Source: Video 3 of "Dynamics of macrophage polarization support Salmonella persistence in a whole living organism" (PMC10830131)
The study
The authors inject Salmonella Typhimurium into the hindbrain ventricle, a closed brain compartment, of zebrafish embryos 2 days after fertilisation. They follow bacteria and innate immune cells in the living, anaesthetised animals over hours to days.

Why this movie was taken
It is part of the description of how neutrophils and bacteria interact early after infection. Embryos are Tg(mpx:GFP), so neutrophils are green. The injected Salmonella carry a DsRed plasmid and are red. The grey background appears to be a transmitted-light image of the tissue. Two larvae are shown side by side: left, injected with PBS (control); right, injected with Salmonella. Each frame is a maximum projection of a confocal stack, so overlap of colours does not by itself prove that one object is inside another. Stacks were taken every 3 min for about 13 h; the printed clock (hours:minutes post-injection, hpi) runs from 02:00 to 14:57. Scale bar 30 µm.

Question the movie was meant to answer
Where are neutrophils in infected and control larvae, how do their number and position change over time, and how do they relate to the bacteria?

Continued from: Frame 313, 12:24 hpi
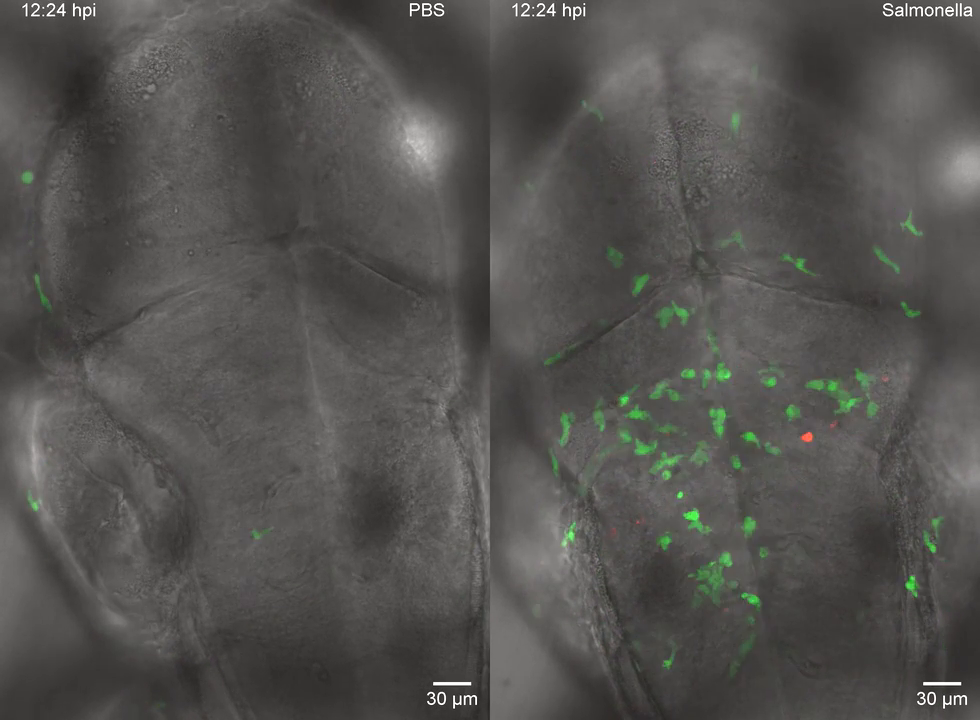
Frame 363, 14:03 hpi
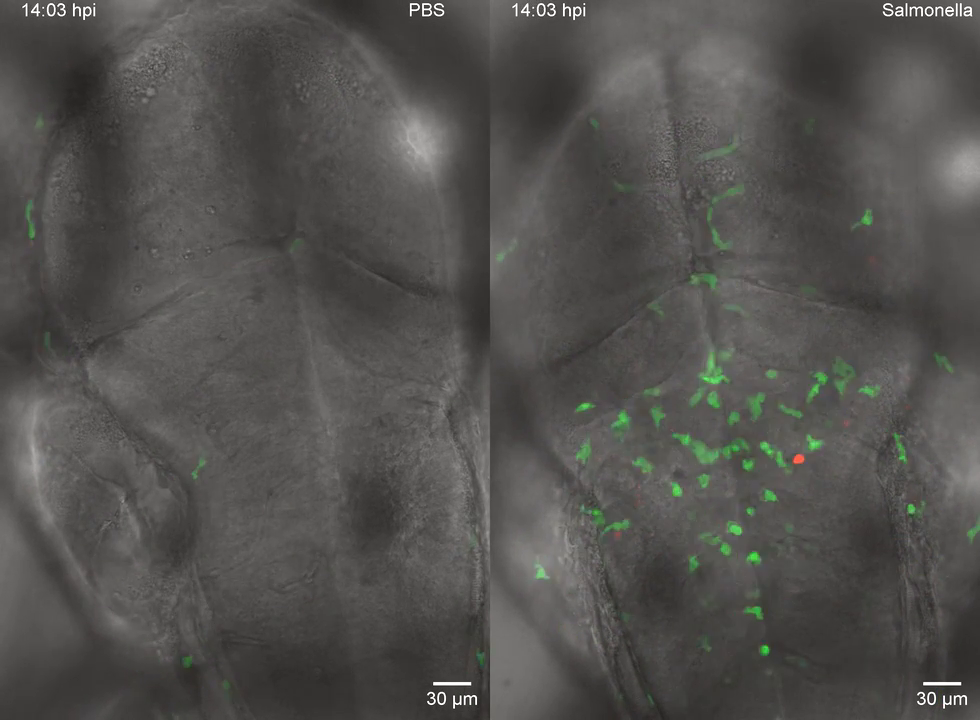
The infected larva's neutrophils stay in patrol mode, with weak clustering but no return to the dense swarms seen before 10 hpi. The rear midline group breaks up, and by 12:39 a dozen or more cells gather loosely on one side of the midline. This group loosens by 13:12. A short file forms at 13:30 and becomes, by 13:42, a small group of about ten rounded cells beside the midline, which is dispersed again by 14:03. Relay may still work over short distances, with attractants too weak or cells too few to draw in the rest. GFP-cell numbers fall only slightly, so the response has not resolved. Elongated cells along the midbrain midline fit continued traffic, though its direction is unclear.

The large DsRed clump wanders back, outward, inward and then forward in steps of roughly 30-40 µm, with pauses, ending about 25 µm from its start. Its cell-like size and stop-and-go motion further support a macrophage carrier. It stays bright while neutrophils pass or touch it without lasting overlap, so its bacteria probably remain sheltered. Faint DsRed spots persist laterally. The control shows only lone patrolling cells, some near the ear.

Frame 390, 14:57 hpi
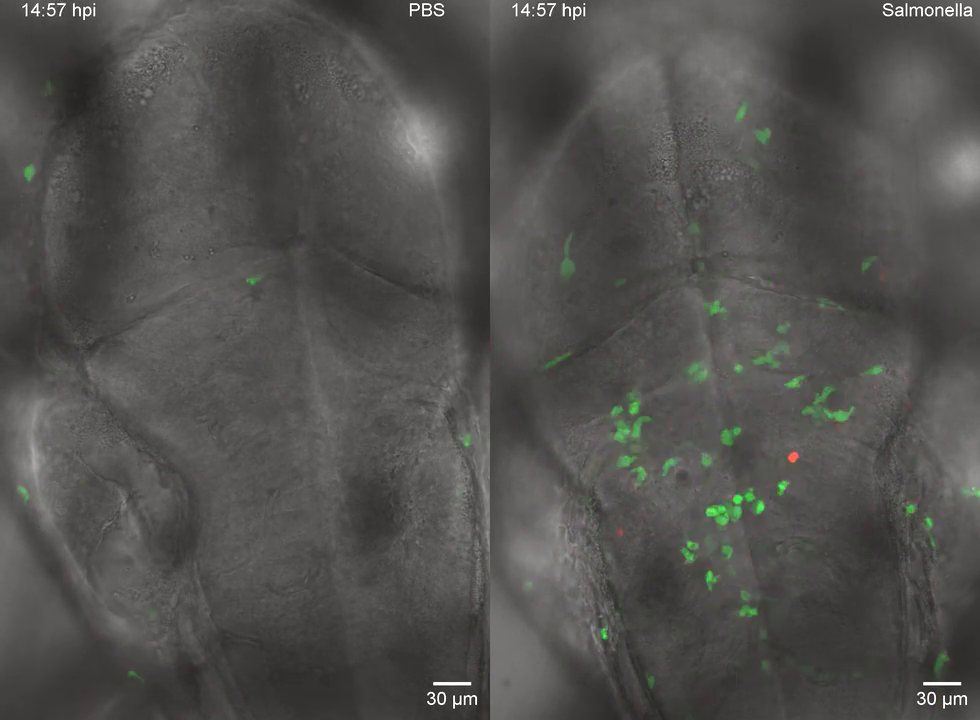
The infected larva's neutrophils keep alternating between search and brief grouping, and the response is still unresolved almost 15 h after injection. They shift between loose groups and bands until about 14:39. Some then draw together just behind the centre of the hindbrain, where about eight rounded cells form a tight knot by 14:57, with looser groups on both flanks. This cluster is far smaller than the earlier swarms. It contains no obvious DsRed, so a host-derived signal, such as LTB4 from a dying or activated neutrophil, could be holding it. GFP-covered area over the hindbrain falls by a further fifth or so in this hour, to about a third of its 02:00 value, which suggests slow loss by departure or death, or a depth change, and leaves few cells to relay a signal.

The large DsRed clump moves slightly forward, inward and back within about 20 µm, staying compact and bright. Neutrophils touch it between about 14:06 and 14:21 and leave, and the knot forms some 60 µm away, consistent with bacteria sheltered in a macrophage, though no macrophage marker is present to prove it. Faint DsRed spots persist, so clearance is incomplete. The control shows only isolated patrolling neutrophils.

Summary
Neutrophils respond to Salmonella in the hindbrain ventricle by mass recruitment, then repeated local swarming and search. Roughly a hundred already occupy the infected hindbrain at 02:00. They disperse by about 03:30, then converge within minutes at 04:18 on bacteria beside the midline. Swarms loosen and re-form on that side about once an hour, peaking near 05:00 (the largest), 06:03, 07:09 and 08:03; the last opens into a crescent by 09:06. Relayed attractants such as LTB4 probably drive this: clustering zebrafish neutrophils at wounds amplify LTB4 synthesis through ATP (PMC7372224), and mouse neutrophils limit swarming by receptor desensitisation (PMC9038224). Neither is visible here. After about 10:00 the groups are smaller and scattered.

The pool thins as swarming weakens. GFP-covered area over the infected hindbrain holds until about 06:30, falls to under half of its 02:00 value by 10:36 and ends at about a third, with no dimming of single cells. Departure, death or a depth change could explain this, and fewer cells may have contributed to weaker swarming. DsRed outside one large clump also falls by more than 90%, mostly between 05:00 and 11:00, while that clump keeps its brightness. The control shows only sparse patrol throughout.

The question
Partly answered. Position is clear: infected-larva neutrophils concentrate in the hindbrain from 02:00, whereas control neutrophils stay mostly at the head margins. Infected hindbrain numbers start near 100 and fall to roughly 35-45; the control has none to three. These are estimates, because packed cells overlap. Position changes from clusters (02:00) to swarms (04:18-09:06), then dispersed groups (10:45, 14:57). Another movie of the study, with a second infected and control pair, also shows falling neutrophil signal from 3 to 14 hpi in infection and few neutrophils with PBS.

Neutrophils gather at some bacterial sites and only touch others. Uptake is plausible where rounded cells overlap DsRed at 02:00, and a swarm and its DsRed spot move together between 07:24 and 08:00, but projections cannot prove it. Recruitment before 02:00 is unseen, and one larva per condition here gives no measure of variation.

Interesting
1. Neutrophils swarm in roughly hourly pulses, repeatedly on the same side of the midline. A lasting stimulus with a self-limiting relay could explain this. I am confident of the pulses, but unsure of the mechanism. Test with LTB4-receptor or grk2 mutants, calcium reporters and cell tracking in several larvae.

2. A compact, cell-sized DsRed clump stays fixed until about 05:15, then moves in steps, and stays bright despite many brief neutrophil contacts (02:42, 07:27, 09:30). This suggests a macrophage that shelters bacteria; in another movie of the study, labelled macrophages already overlap bacteria 35 minutes after injection. Motility is clear and a macrophage carrier is likely; bacterial survival is unknown, since DsRed can outlast viability. Test with an mpeg1 reporter, macrophage depletion and a bacterial growth reporter, checking single optical planes.

3. Neutrophils also cluster without obvious DsRed (06:24, 11:36, 14:57). Dying host cells could attract them, and Salmonella does kill zebrafish neutrophils within hours in other work (PMC12830592), but dim, plasmid-free or masked bacteria could too. I am moderately sure of the observation, not of its cause. Test with a cell-death dye, a chromosomal bacterial label and laser killing of single neutrophils.

